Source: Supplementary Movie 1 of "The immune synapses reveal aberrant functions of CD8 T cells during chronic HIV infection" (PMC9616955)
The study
The authors place human CD8 T cells, purified from the blood of people with or without HIV, on glass-supported planar lipid bilayers that mimic a target cell surface. They compare the contact interfaces that the T cells form.

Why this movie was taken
It is part of the basic description of how polyclonal CD8 T cells interact with the bilayer, and follows one contact site over time. The bilayer carries fluorescent anti-CD3 antibody, which binds the TCR/CD3 complex, and fluorescent ICAM-1, the ligand of the T-cell integrin LFA-1. Overlay of confocal and interference reflection (IRM) images: anti-CD3 green, ICAM-1 blue, IRM red. Both fluorescent labels are on the bilayer molecules, not on the cell; in IRM, close cell-bilayer contact appears dark on a lighter background. Single panel, 16 frames, one every 2 min for 30 min after cells were exposed to the bilayer, at 37 °C. The donor's HIV status is not stated for this movie. No scale bar or clock is printed.

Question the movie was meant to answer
How do the contact area and the distributions of anti-CD3 and ICAM-1 at the interface change over time, if at all?

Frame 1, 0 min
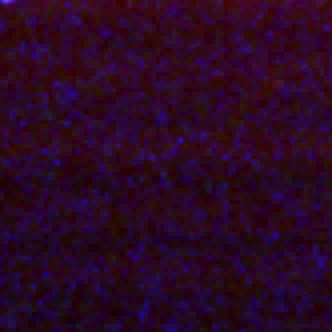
The system is half cell, half artificial: a human CD8 T cell is offered a fluid lipid bilayer that stands in for a target cell. The bilayer presents anti-CD3, which engages the TCR/CD3 complex and substitutes for antigen, and ICAM-1, which binds the integrin LFA-1. In other work, actin flow set up by TCR signalling helps pull LFA-1 into its high-affinity state and sweeps TCR clusters inward, while LFA-1–ICAM-1 gathers in a surrounding ring [PMC6156151]. That mature synapse seals the contact and helps direct cytolytic granules at the target. Because the labelled ligands diffuse in the bilayer, they should pile up wherever T-cell receptors capture them, so their patterns report receptor engagement indirectly. The movie asks whether, and how, contact area and both patterns change over 30 minutes.

At this moment no T cell has formed a detectable contact here. ICAM-1 lies scattered as faint speckles with no ring or patch, anti-CD3 scarcely rises above background, and the interference signal shows no discrete dark footprint of close membrane apposition, only broad uneven shading. The ligands are therefore probably still unengaged. The cell itself is invisible to these labels, but the study's companion bright-field film of it shows it already nearby: rounded, off to one side of the future contact site, and carrying a small protrusion. This frame serves as the pre-contact baseline.

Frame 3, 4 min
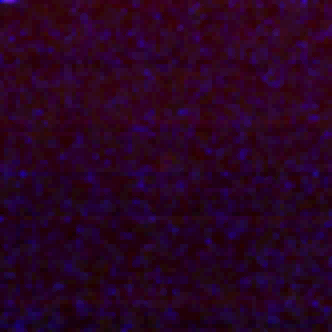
The T cell is still on its way and has not engaged the bilayer, so after 4 minutes the ligands appear unbound. ICAM-1 has gathered into no patch or ring, anti-CD3 stays near background, and no dark interference footprint marks a membrane pressed close to the bilayer. The ICAM-1 speckles do not hold their positions from frame to frame. This fits ligands diffusing freely, but at 2-minute spacing it cannot be told from detector noise.

A small spot of raised interference appears near the middle of the field at 2 minutes and again, weaker and displaced, at 4. In the companion bright-field film these spots coincide with the cell's lower rim at 2 minutes and with its thin protrusion at 4, so they probably mark cell membrane held just off the bilayer rather than adhering. The same film shows the rounded cell shifting by about one cell diameter over these 4 minutes, with its protrusion changing side. The delay before engagement therefore probably reflects a loosely held cell drifting or rolling until it finds a firm hold, rather than slow receptor signalling.

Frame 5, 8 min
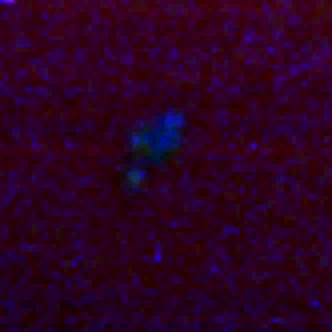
A T cell has now adhered and is capturing both ligands. ICAM-1 is concentrated in an irregular, elongated patch, so LFA-1 is probably already binding it. Anti-CD3 is weaker but clearly above background along one flank of the patch and in a small separate focus, where it overlaps ICAM-1; TCR/CD3 is therefore probably engaged too. The interference signal darkens beneath the patch and around the focus, as expected if the membrane is pressed close to the bilayer. At 6 minutes a faint dark spot at this site may have been the first touch, but ligand build-up became clear only by 8 minutes.

The cell has not sorted its receptors into a central TCR cluster with an ICAM-1 ring. Its patchy contact suggests that separate protrusions touched down first, with actin-driven spreading still to join them. LFA-1 could have been activated by these first TCR signals, or been partly active beforehand; 2-minute sampling cannot tell which.

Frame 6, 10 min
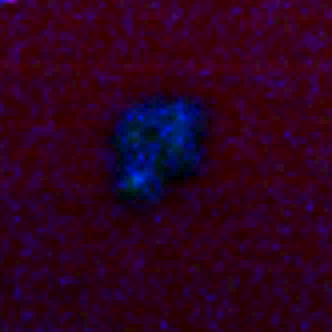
The T cell is spreading quickly: in two minutes its contact has grown roughly three- to fourfold, and the separate touchdown sites have joined into one lobed footprint. This supports the earlier idea that scattered protrusions would merge, and the speed fits actin-driven spreading, probably triggered by TCR signals and held down by LFA-1, though actin itself is unlabelled. The interference signal is now dark across the whole footprint, so the membrane is closely apposed almost throughout.

LFA-1 is probably capturing ICAM-1 over most of this area, densest at the former outlying focus and along a band near the original patch. Along part of the edge the membrane is close but ICAM-1 is sparse, perhaps because newly advanced membrane has not yet built up bonds.

Anti-CD3 remains weak and patchy, strongest beside the ICAM-1-rich focus near the edge. A small ICAM-1-poor gap inside the contact holds little anti-CD3, so it is not a central TCR cluster. Adhesion has so far outpaced receptor sorting.

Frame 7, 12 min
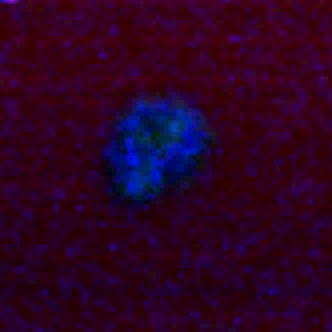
The T cell's spreading has stopped, and receptor sorting may be starting. After the earlier threefold jump its contact no longer grows: it advances a little along one flank and gives up slightly more elsewhere, so the area is unchanged or a few per cent smaller and the footprint fuller. Actin-driven protrusion is probably balanced by membrane tension and contraction.

LFA-1 meanwhile appears to be capturing much more ICAM-1, whose total in the contact has nearly doubled in two minutes. It has brightened into coarser clusters and now fills much of the edge where the membrane had been close but ICAM-1 sparse. That supports the idea that bonds lag behind newly advanced membrane.

The densest ICAM-1 now lies mostly around an off-centre, ICAM-1-poor region, where anti-CD3 has risen to well above the contact's average. The strongest anti-CD3, however, still overlaps dense ICAM-1 nearby, and the anti-CD3 at the former outlying focus has become more diffuse. Inward transport of TCR clusters by actin flow could explain this, but so could local unbinding and fresh capture, since no cluster can be tracked across two minutes. The partial ICAM-1 belt overlaps anti-CD3, so this is not yet a mature synapse.

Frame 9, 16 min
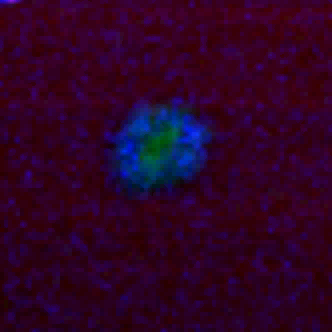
The T cell has now sorted its receptors into a recognisable, still imperfect synapse. Anti-CD3 built up in the ICAM-1-poor region and a smaller neighbouring focus by 14 minutes, when ICAM-1 already surrounded that region on all sides, and by 16 these form one elongated central band, so TCR/CD3 is concentrating there. Retrograde actin flow probably carries bound TCRs inward. Because anti-CD3 has also brightened overall, by about half since 12 minutes, the cell is probably capturing more from the bilayer, so central capture in place could contribute.

LFA-1-bound ICAM-1 has meanwhile thinned in the centre and now sits mainly in coarse clusters along both flanks. The short TCR–anti-CD3 bond and the longer LFA-1–ICAM-1 bond may favour this separation by holding the membranes at different distances. The belt remains weak where anti-CD3 extends toward one end of the contact, so any seal is probably uneven.

The contact is now shrinking: the footprint has lost almost a quarter of its area since 12 minutes. In mouse CD4 T cells on bilayers a similar contraction follows spreading and needs myosin IIA [PMC3421155], so actomyosin contraction overtaking protrusion is a likely cause here, though neither is labelled.

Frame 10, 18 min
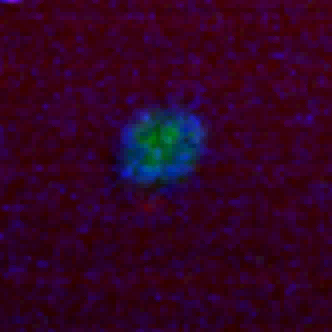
The T cell keeps drawing its contact in, which crowds its engaged TCR/CD3. The footprint has shrunk by about another quarter, supporting the idea that contraction now outweighs protrusion. Anti-CD3 is brighter over a wider part of the interior, and its peak is up by roughly a third, yet its total has risen only about a tenth. Much of the brightening therefore probably comes from packing already bound ligand into a smaller area, with fresh capture from the bilayer adding a smaller share.

The central TCR band has not condensed into one cluster. It now appears as several joined foci around a small spot where ICAM-1 persists, so the single band at 16 minutes was a passing arrangement. New clusters may be arriving faster than they merge.

LFA-1-bound ICAM-1 has lost its brightest flank clusters and forms a thinner, more even rim. It now lines the end where the belt was weak and is thinner at the opposite end, but it is present all the way round, so this is the most even belt so far. Bonds have probably been released and re-formed as the edge retracted.

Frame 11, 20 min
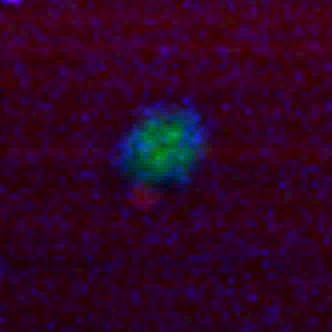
The T cell keeps engaging more TCR/CD3 while its contact holds roughly the same size, so the contraction seen until 18 minutes has paused with the footprint at a little over half of its widest area. Anti-CD3 now fills most of the interior, with its brightest foci in a different arrangement around small weaker spots. The receptors have therefore not condensed into one central cluster. Total anti-CD3 is up slightly without further shrinkage, so fresh capture continues.

LFA-1-bound ICAM-1 has thinned most at the end where its rim was thick at 18 minutes. Anti-CD3 reaches closer to that edge, beyond which a strip stays dark in interference but holds little of either ligand. The membrane there is probably still close after losing integrin bonds. ICAM-1 persists along the flanks, so the belt's weakest point has moved and any seal remains uneven.

Just outside this end, a bright interference patch, faint at 18 minutes, has strengthened. It coincides with a small knob at the cell edge in the companion bright-field film, on the side where the cell has carried its protrusion since before spreading. The patch therefore probably marks that uropod-like protrusion held just off the bilayer.

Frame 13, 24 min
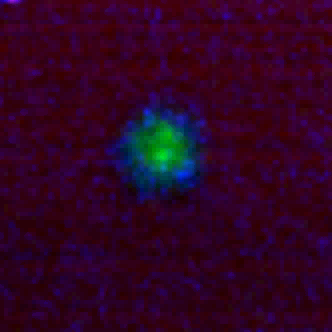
The T cell is now condensing its engaged TCR/CD3 toward the centre, so its contact comes closer to a classic synapse than at any earlier point. The scattered anti-CD3 foci had largely joined by 22 minutes. By 24 minutes anti-CD3 is brighter in a narrower central zone, with one compact peak and a weaker neighbouring focus, while the outer interior has dimmed. Dimming outside as the centre brightens favours inward transport, probably on actin flow, now outpacing fresh capture nearer the edge, though selective unbinding there could contribute.

LFA-1-bound ICAM-1 has re-formed at the end that had lost it and now surrounds the centre as an uneven, clustered belt, densest on one flank and thin on another. The contact has begun to spread again: its footprint is almost a third larger than at 20 minutes. The TCRs are therefore being centralised while the edge advances, so the core is not simply being squeezed together by contraction.

The bright interference patch faded by 22 minutes and is gone by 24. The small protrusion is still visible there in the companion bright-field film, so it was probably not withdrawn. It may have moved to a different height above the bilayer, or the spreading contact may have drawn its base down.

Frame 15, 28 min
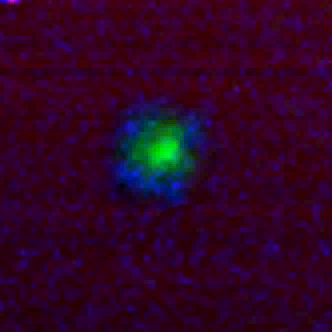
The T cell has consolidated its engaged TCR/CD3 into a single dominant central cluster, the step it had failed to complete earlier. The peak and weaker focus seen at 24 minutes had joined by 26, and by 28 the merged anti-CD3 cluster is brighter and more compact, though still off-centre with a dim shoulder on one side. ICAM-1 beneath the core has fallen to near background, so the two receptor systems are now well separated there. This supports continued inward transport. The brightening core probably also reflects continued binding of fresh anti-CD3, whose total has risen by about a tenth since 24 minutes.

LFA-1-bound ICAM-1 keeps rearranging around this core. It is now densest at one end, while the flank that held its brightest cluster at 24 minutes has thinned and anti-CD3 reaches nearly to the edge there. The cell may be maintaining its belt by turning over integrin bonds, or clusters may be sliding around it; any seal is probably still uneven. The footprint creeps up by a little under a tenth, so the contact is still slowly re-expanding while its receptors remain mobile within it.

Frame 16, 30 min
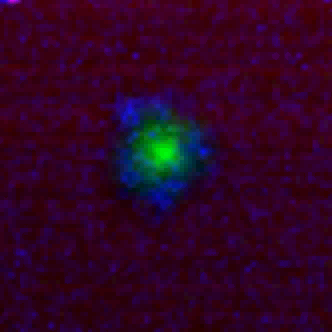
The T cell keeps its central TCR/CD3 cluster while its edge becomes more active, so the synapse is maintained dynamically. The anti-CD3 core stays about as bright and compact as at 28 minutes, but the one-sided shoulder has become a more even halo. Total anti-CD3 rises by only a few per cent, the smallest step since contact, so capture may be approaching a plateau.

LFA-1-bound ICAM-1 has thinned along part of the end where it was densest and strengthened at the opposite corner. It extends outward in short lobes at both places, with a bright spot on the flank where anti-CD3 had nearly reached the edge. The footprint is about an eighth larger than at 28 minutes and more angular, suggesting small actin-driven protrusions. Thin stretches in the belt, and ICAM-1 specks within the halo, suggest that any seal is uneven.

Over 30 minutes, this contact spread rapidly, contracted to a little over half its widest area by 18–20 minutes, then slowly re-expanded to nearly nine-tenths of it. Anti-CD3 moved from patchy to central, while ICAM-1 shifted from widespread to a mobile peripheral belt and ended at about half its peak amount.

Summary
A CD8 T cell reads this artificial target through TCR/CD3, which binds anti-CD3, and grips it through LFA-1, which binds ICAM-1. Because the labelled ligands can move in the bilayer, their build-up reports receptor engagement indirectly. The companion bright-field film shows the rounded cell nearby from the start, reaching the site only by 6 minutes, when a possible first touch appears; patchy adhesion is clear at 8. The cell then spread roughly threefold in two minutes, to its widest contact at 10–12, with ICAM-1 captured across most of the footprint and anti-CD3 weak. By 14–16 minutes ICAM-1 surrounded a central anti-CD3 region. The contact contracted to a little over half its widest area by 18–20 minutes, while anti-CD3 brightened into several foci that filled most of the interior. It then slowly re-expanded, as the foci condensed by 24 and became one dominant core by 28, inside an uneven, shifting ICAM-1 belt. At 30 minutes the core persisted while the edge extended short lobes. Actin-driven spreading, actomyosin contraction and inward receptor transport probably explain this sequence, but none was labelled.

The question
All three features change. Contact area rises from nothing (0–4 minutes) to a maximum at 10–12, falls by about 45% by 18–20, then regrows to nearly nine-tenths of the maximum by 30. Anti-CD3 goes from weak and patchy (8–10) to a central band (16), multiple foci (18–20) and a bright single core (28–30), and its total rises throughout, slowing at the end. ICAM-1 goes from widespread (10–12) to a peripheral belt (14–30) that is uneven and keeps shifting, while it clears almost completely from under the core by 26. Its total peaks at 12, falls by more than half by 22 and does not recover with the area. The result is a bull's-eye, mature-type synapse. The movie answers clearly for this one contact, but only partly for polyclonal CD8 T cells generally: other cells in the same study's films keep several separate anti-CD3 clusters or crawl away, and 30 minutes may not reach the endpoint.

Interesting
First, both ligands were engaged by 8 minutes, but ICAM-1 peaked at 12, when anti-CD3 had reached only about two-fifths of its final amount. LFA-1 may have been partly active already, or a few TCR signals may have sufficed. I am confident of the different time courses, but not of which receptor engaged first or why. Bilayers lacking anti-CD3, faster imaging and antibodies to active LFA-1 would test this.

Second, anti-CD3 kept accumulating through contraction and re-expansion alike, rising by about half from 16 to 28 minutes. Fresh capture probably continues alongside inward transport, and the core might include shed TCR-bearing vesicles, as in human helper T cells on similar bilayers [PMC6748831]. Continued accumulation is clear; vesicles are speculative. Photobleaching the core, acutely blocking actin, and removing the cells to look for TCR left behind would help separate these.

Third, the ICAM-1 belt's weak points moved (16–30 minutes), suggesting that integrin bonds turn over or slide, and perhaps a leaky seal that might let cytolytic granule contents escape. The thin stretches are clear; leakage is a guess. In the study's degranulation film of another mature synapse, CD107a appears mostly inside the ICAM-1 ring, with some spots outside it. Imaging talin and actin with CD107a, and measuring escaped perforin, would test it.

